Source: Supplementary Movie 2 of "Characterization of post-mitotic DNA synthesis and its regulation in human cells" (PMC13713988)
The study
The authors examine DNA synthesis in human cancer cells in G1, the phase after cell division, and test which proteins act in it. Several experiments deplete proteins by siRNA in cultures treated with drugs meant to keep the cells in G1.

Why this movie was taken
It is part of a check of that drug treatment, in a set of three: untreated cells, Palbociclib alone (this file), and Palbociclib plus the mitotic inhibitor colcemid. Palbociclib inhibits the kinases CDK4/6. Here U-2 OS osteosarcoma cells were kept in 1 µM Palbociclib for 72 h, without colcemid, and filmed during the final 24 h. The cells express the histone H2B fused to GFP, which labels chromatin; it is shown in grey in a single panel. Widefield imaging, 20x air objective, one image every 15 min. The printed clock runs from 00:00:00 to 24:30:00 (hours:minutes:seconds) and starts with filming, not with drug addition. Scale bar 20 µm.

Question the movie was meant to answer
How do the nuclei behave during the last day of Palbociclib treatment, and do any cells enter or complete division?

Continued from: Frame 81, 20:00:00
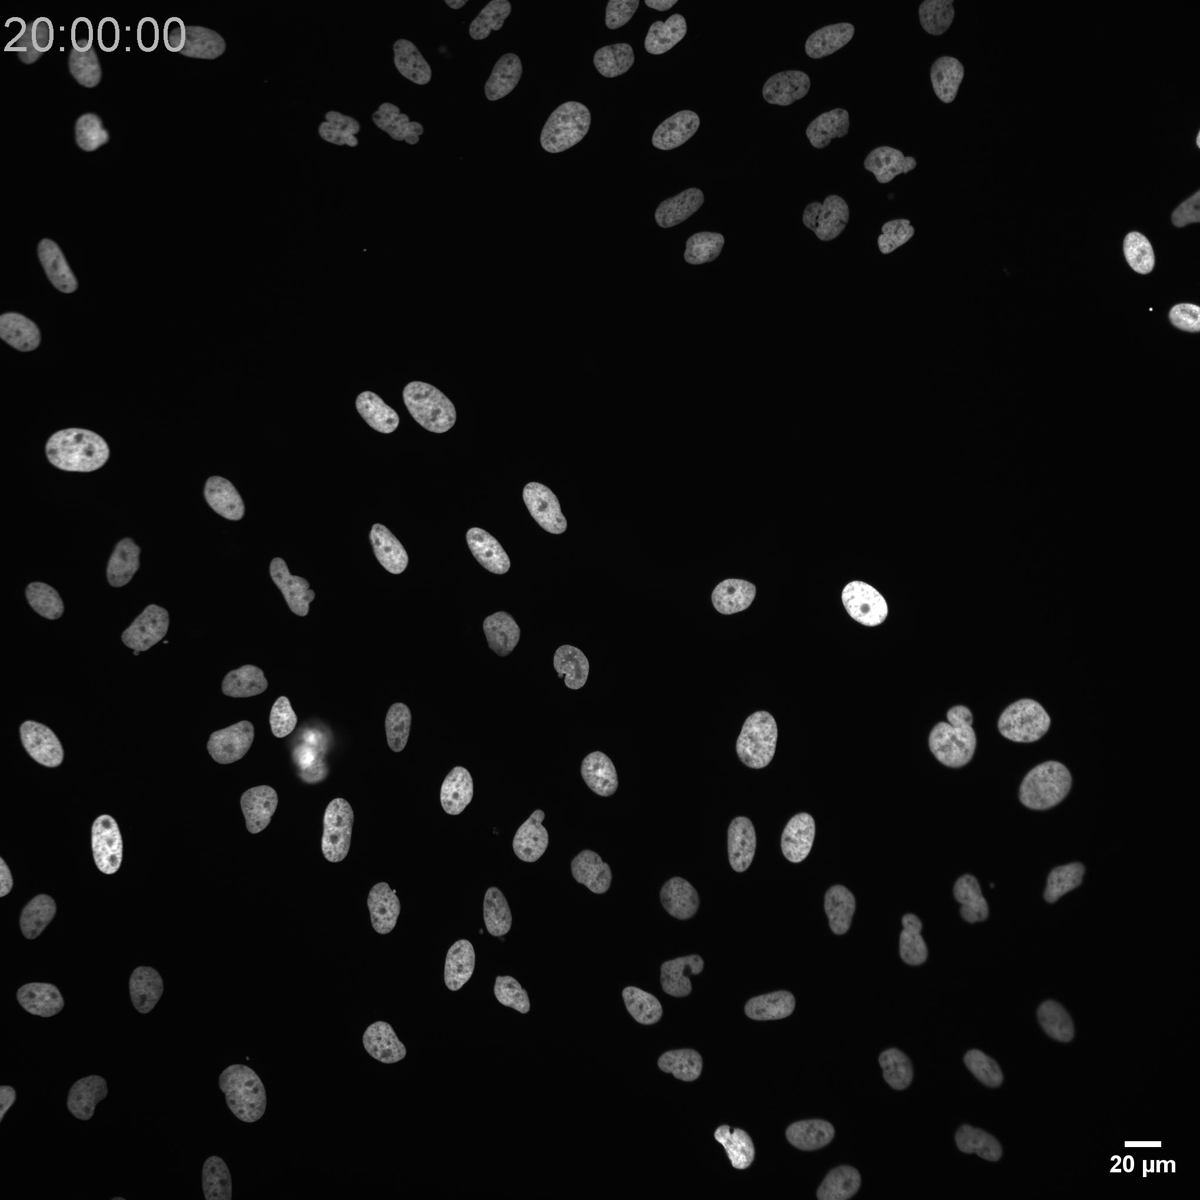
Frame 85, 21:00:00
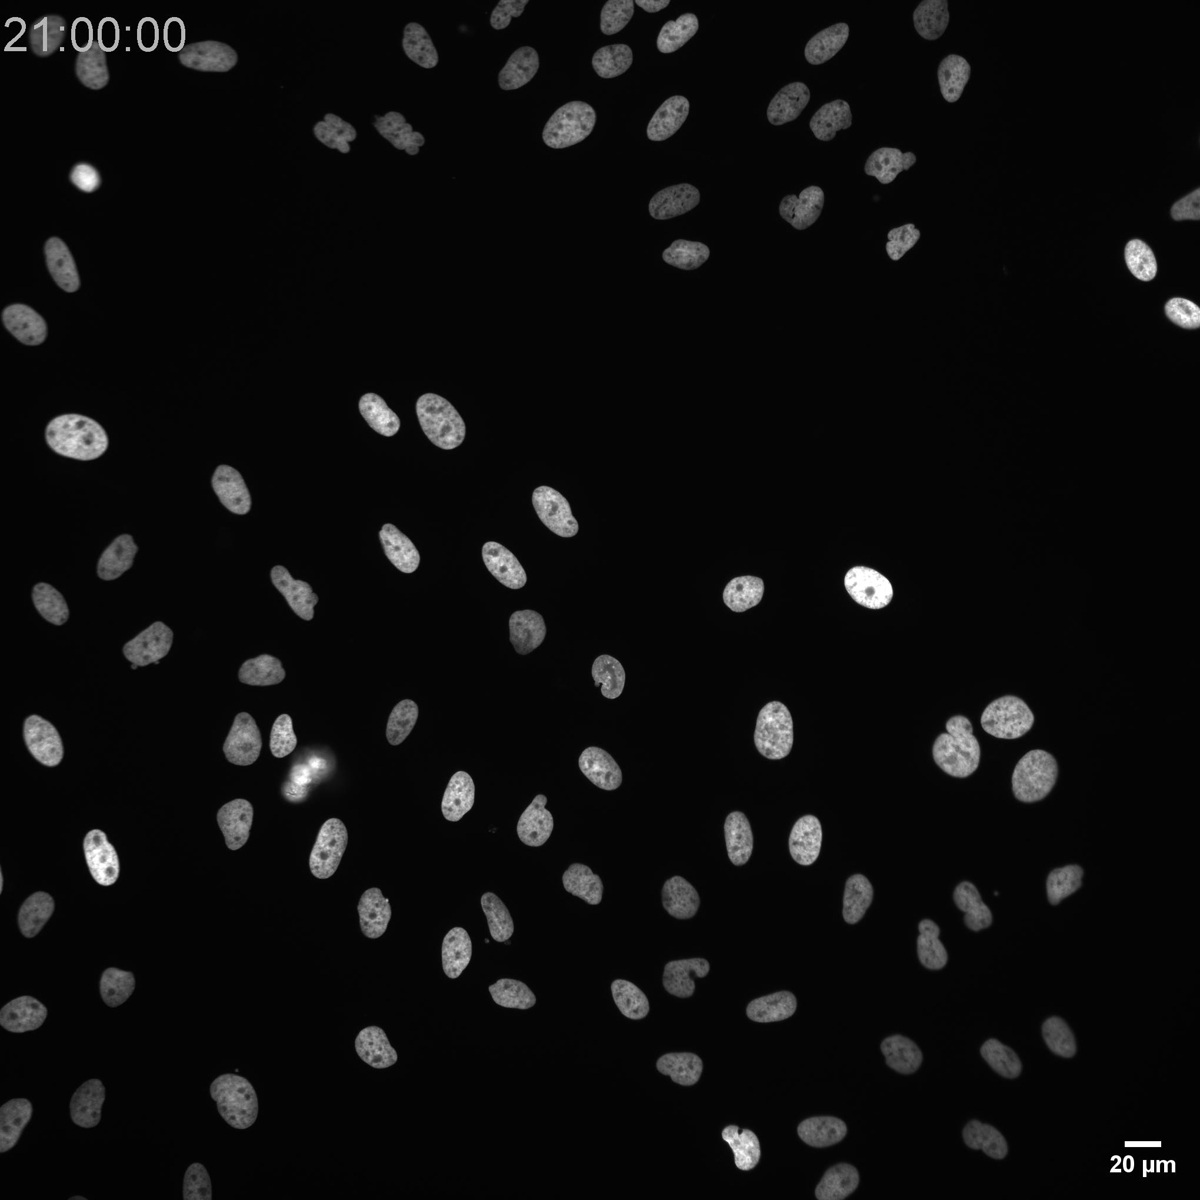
The G1 block holds for a fourth hour, about 69 h into Palbociclib, with no clear division, but the slow daughter at the upper left rounds up again. Its nucleus loses its bud and texture from about 20:30, and by 21:00 it is a small, bright, smooth, blurred oval, carried roughly 25 µm by its cell. A daughter born around 15:00 could hardly reach mitosis again within six hours. The cell is therefore more likely rounding up through poor adhesion or starting to die; its sister stays flat and textured. The count stays at twelve clear divisions.

In the left-hand group, a bright interphase nucleus constricts near one end at 20:45 without condensing, so this is envelope deformation. The apoptotic-looking fragments turn again but stay bunched, and the fourth division's daughters remain lobed.

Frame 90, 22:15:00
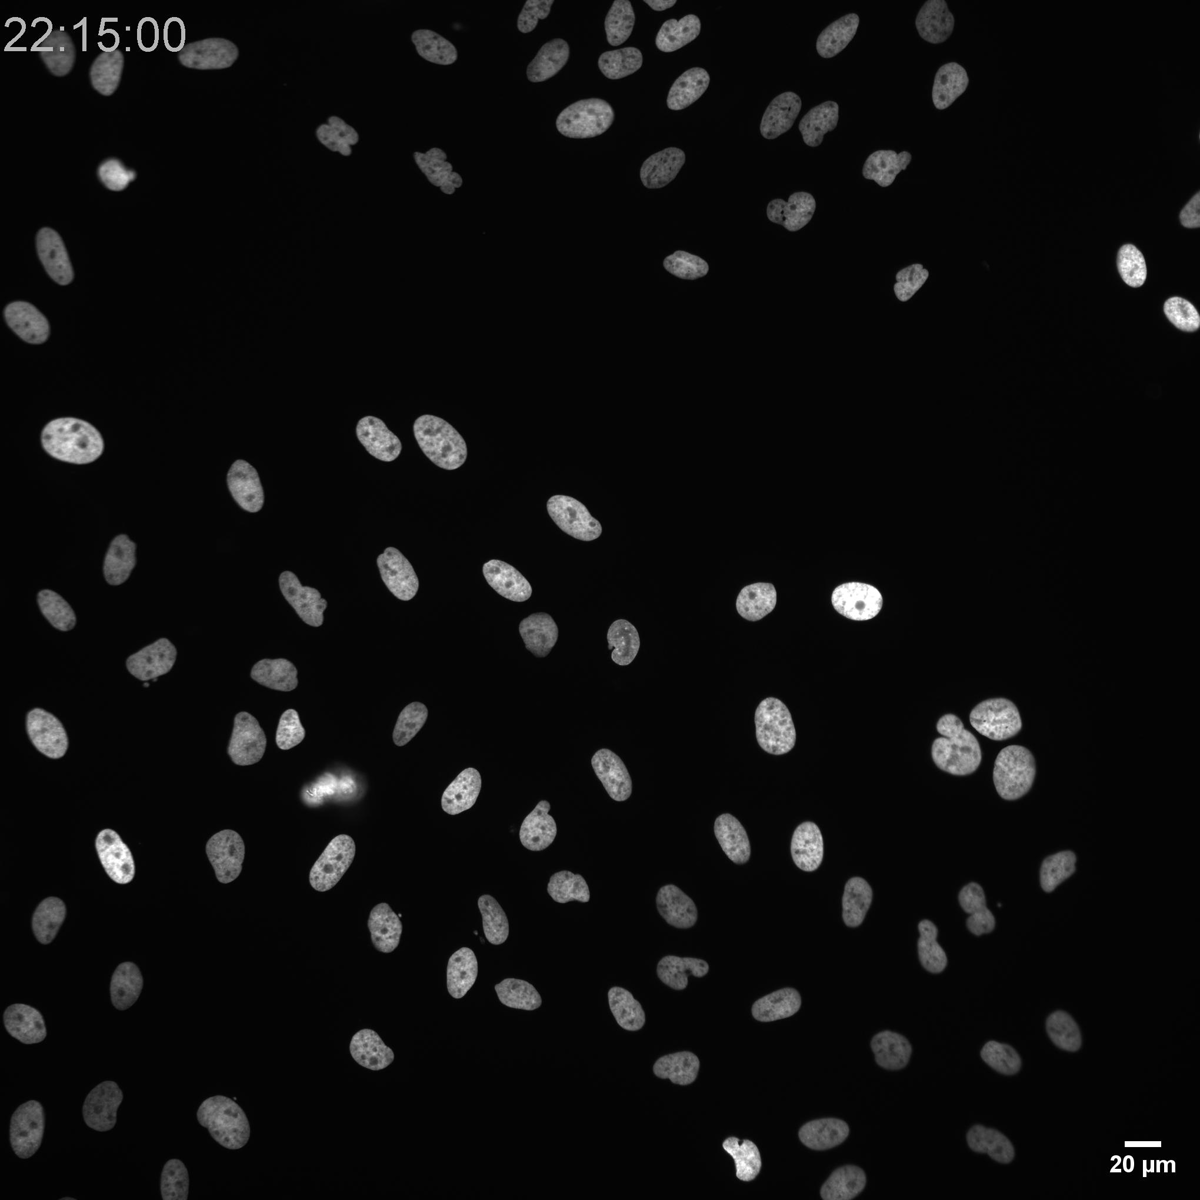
The G1 block still holds about 70 h into Palbociclib. No cell has clearly entered mitosis since the pair that divided around 15:30, so the count stays at twelve clear divisions. None of the escapees' daughters has visibly returned to mitosis either. That fits renewed arrest but is a weak test, because even the oldest are only about 17 h old, less than a typical U-2 OS cycle.

The compact daughter at the upper left forms no plate or anaphase pair over this 75 min, which makes mitotic entry less likely. Its nucleus dims slightly and pushes out a small side bud from 21:30 that persists, so the cell is probably poorly attached and deforming its nucleus, or slowly dying.

The bright nucleus that constricted in the left-hand group is again a nearly smooth oval, confirming a reversible deformation. Nearby, a tiny chromatin dot that had lain against the edge of an interphase nucleus now sits slightly apart from it, a micronucleus or a thinly tethered bleb. The apoptotic-looking fragments rotate and drift together, still without forming daughters.

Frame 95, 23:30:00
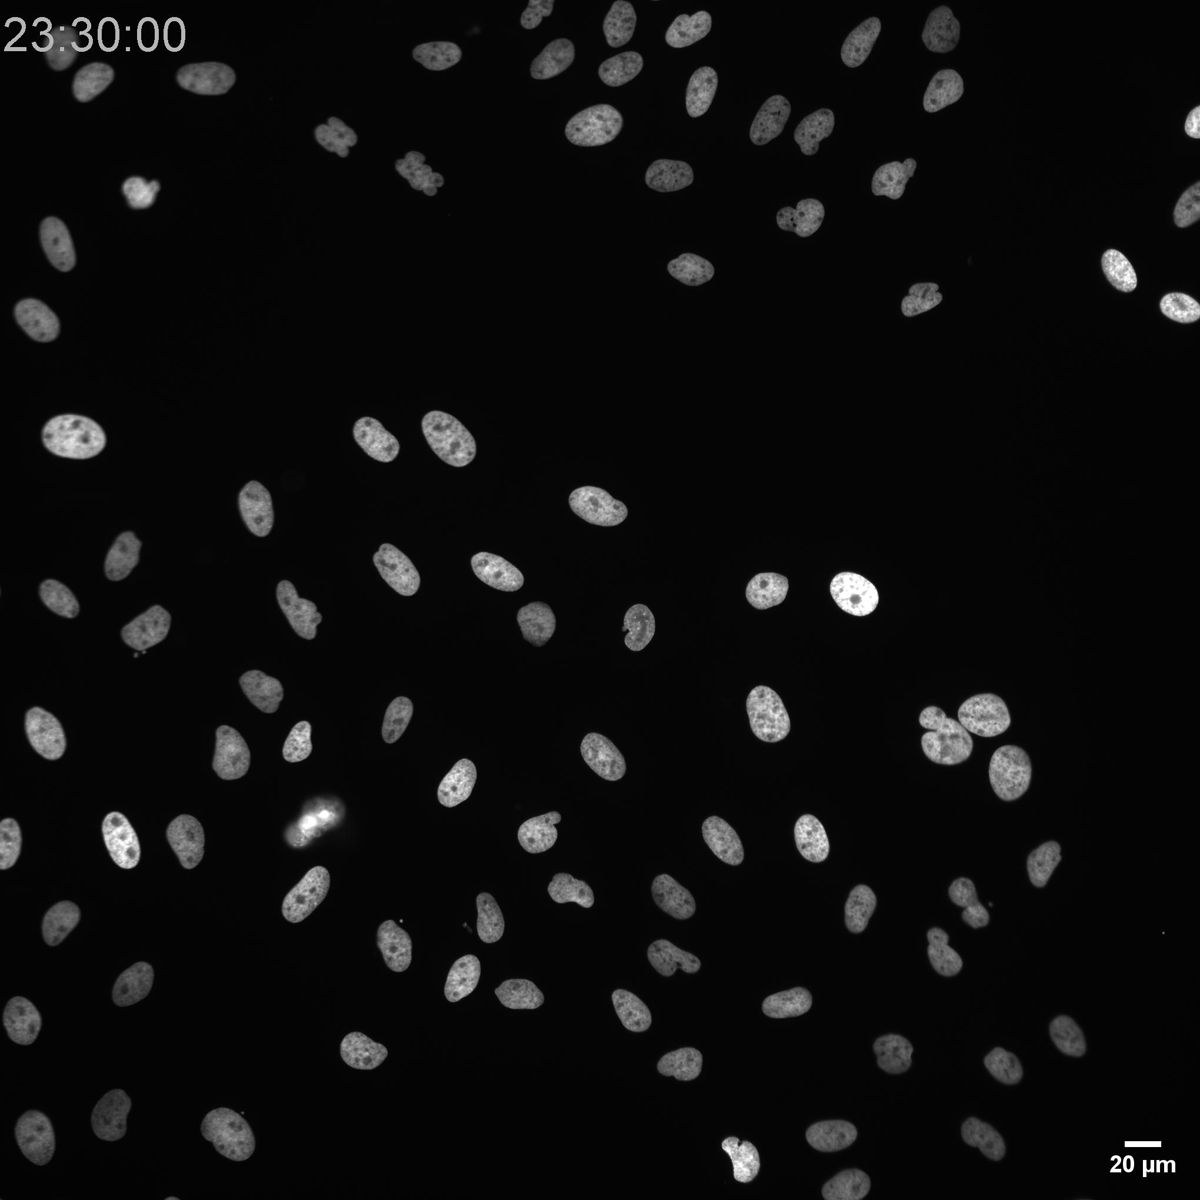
The G1 block holds about 71.5 h into Palbociclib: no cell reaches prometaphase, aligns or separates its chromatin, so the count stays at twelve clear divisions. Eight hours without a clear new mitosis, after twelve in the ten hours before, makes the pause harder to dismiss as chance, as I first did, although clustered escapes weaken that argument. A finite group of late cells passing through mitosis now fits better than a steady leak. Since S and G2 typically take many hours, few cells probably entered S phase early enough after filming began to reach mitosis by now.

The compact daughter at the upper left forms no plate. Its nucleus dims and becomes more lobed by 23:30, fitting partial re-flattening and weighing further against mitosis, though slow death remains possible. The knob on the central nucleus bends sideways but stays attached, again favouring a bleb. The fourth division's daughters keep their lobes, and the apoptotic-looking fragments rotate together without forming daughters.

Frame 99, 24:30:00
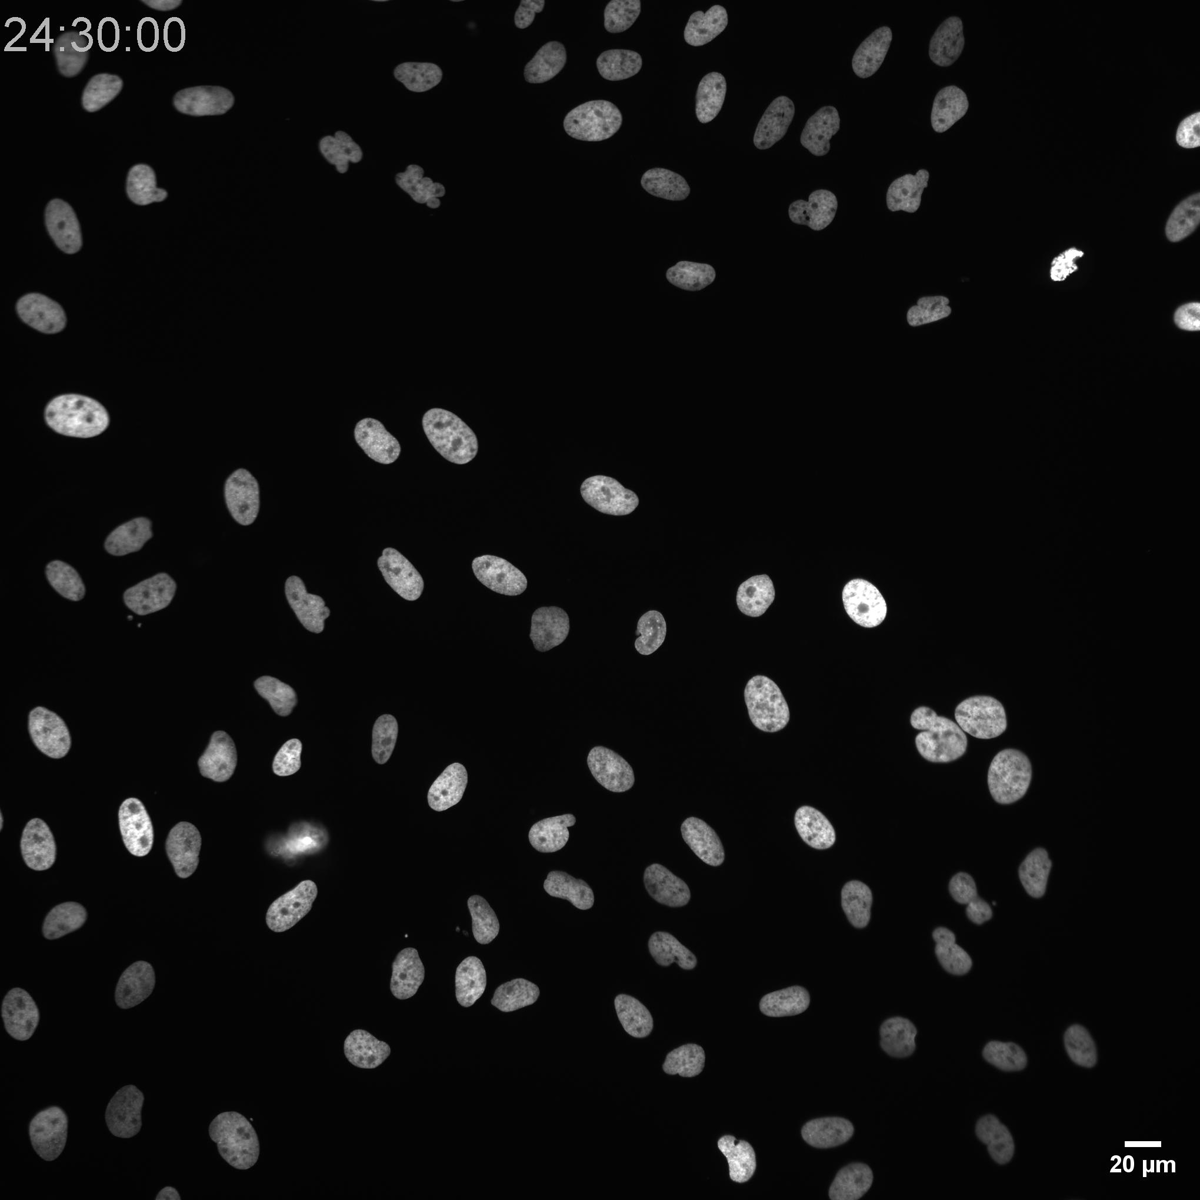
A cell near the right edge of the field enters mitosis about 72 h into Palbociclib, ending almost nine hours without a clear new entry. Its chromatin is granular at 23:45 and coarser by 24:15, a prophase of about half an hour, and by 24:30 it is small, jagged and very bright, with no nucleoli. The same sequence preceded earlier divisions, so prometaphase is far likelier than apoptosis, but the movie ends before anaphase. This weakens my idea that a finite group of late cells had passed through; a slow, irregular leak remains possible.

The compact daughter at the upper left re-flattens, its nucleus becoming larger, dimmer and textured with a side lobe. That argues against both mitosis and death, and supports a poorly attached interphase cell. It and its sister now hold H2B-GFP within about a tenth of each other, as an even division would leave them. The apoptotic-looking remnant blurs further without forming daughters.

The film closes with twelve clear divisions, while most nuclei never left interphase. Palbociclib alone therefore did not abolish division, and escapees could complete mitosis, the step colcemid should block.

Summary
Palbociclib inhibits CDK4/6, which should keep RB active and E2F restrained, holding these U-2 OS cells in G1. H2B-GFP shows most nuclei decondensed throughout, while cells migrate and reversibly bend their nuclei. The block leaks: I count twelve clear divisions, at about 05:30, 06:30, 09:00, 09:30, 11:00–11:15 (three neighbours), 13:00–13:15 (two), 15:00 and 15:30 (two). The 09:30 and 15:00 divisions were tilted out of focus, but in each the two products share the mother's H2B-GFP about equally. Two bright bodies at the start, one in the left-hand group and one at the top edge, were probably cells already in mitosis. Where stages were caught, chromatin went from prophase to anaphase in roughly 30 minutes, so spindle and checkpoint appear functional. Daughters then decondensed and were not seen to divide again. After 15:30 there was no clear mitotic entry until a cell near the right edge condensed at 23:45–24:30, probably to prometaphase. One cell's chromatin clumped around 11:45 and never formed daughters, probably apoptosis.

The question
The movie answers clearly that some cells enter and complete division 53–64 h into Palbociclib: anaphase plates at 09:00 are followed by two decondensed daughters, and similar sequences occur at 06:00–07:30 and 15:00–15:45. Most nuclei stay in interphase, as 00:00, 19:00 and 24:30 show. The untreated movie shows that the drug suppresses division: more than twenty divisions there from about 40 starting nuclei, against twelve here from about 60, roughly a threefold difference between single fields. Whether the undivided cells are all in G1 stays open, because H2B cannot separate G1 from S or G2 and the escape history before filming is unseen. In the frames I sampled of the colcemid movie, I saw bright rounded bodies persist for hours and no normal pair of daughters. Yet at least one rounded cell there (08:15–14:45) re-formed a cluster of small nuclei, so leaving mitosis without dividing still occurs.

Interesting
1. Both daughters of the 09:30 division keep deep lobes for about 15 hours (14:30, 19:00, 24:30), while most daughters smooth. They hold equal H2B-GFP, so a gross loss of chromatin to one side is unlikely; poor chromosome clustering at exit, or subtler missegregation, is unproven. In RPE1 cells, release from long CDK4/6 arrest causes replication stress, and cells that then reach mitosis missegregate chromosomes [PMC8922273]. Filming lamin B1 and tubulin, with and without drug, and staining daughters for 53BP1 would test this.

2. Escapes cluster in place and time, notably three neighbours around 11:00 and two around 13:00. Relatives may share CDK2 or cyclin E activity, but I am unsure: the events are few, and the 15:30 pair lay far apart. Lineage tracking from drug addition with a CDK2 reporter and an S-phase marker would test kinship and separate late finishers from true escapees.

3. The clumped cell in the left-hand group may have died from interphase or in a failed mitosis. Apoptosis is fairly likely, its route uncertain. A caspase reporter with a mitotic marker would distinguish them.

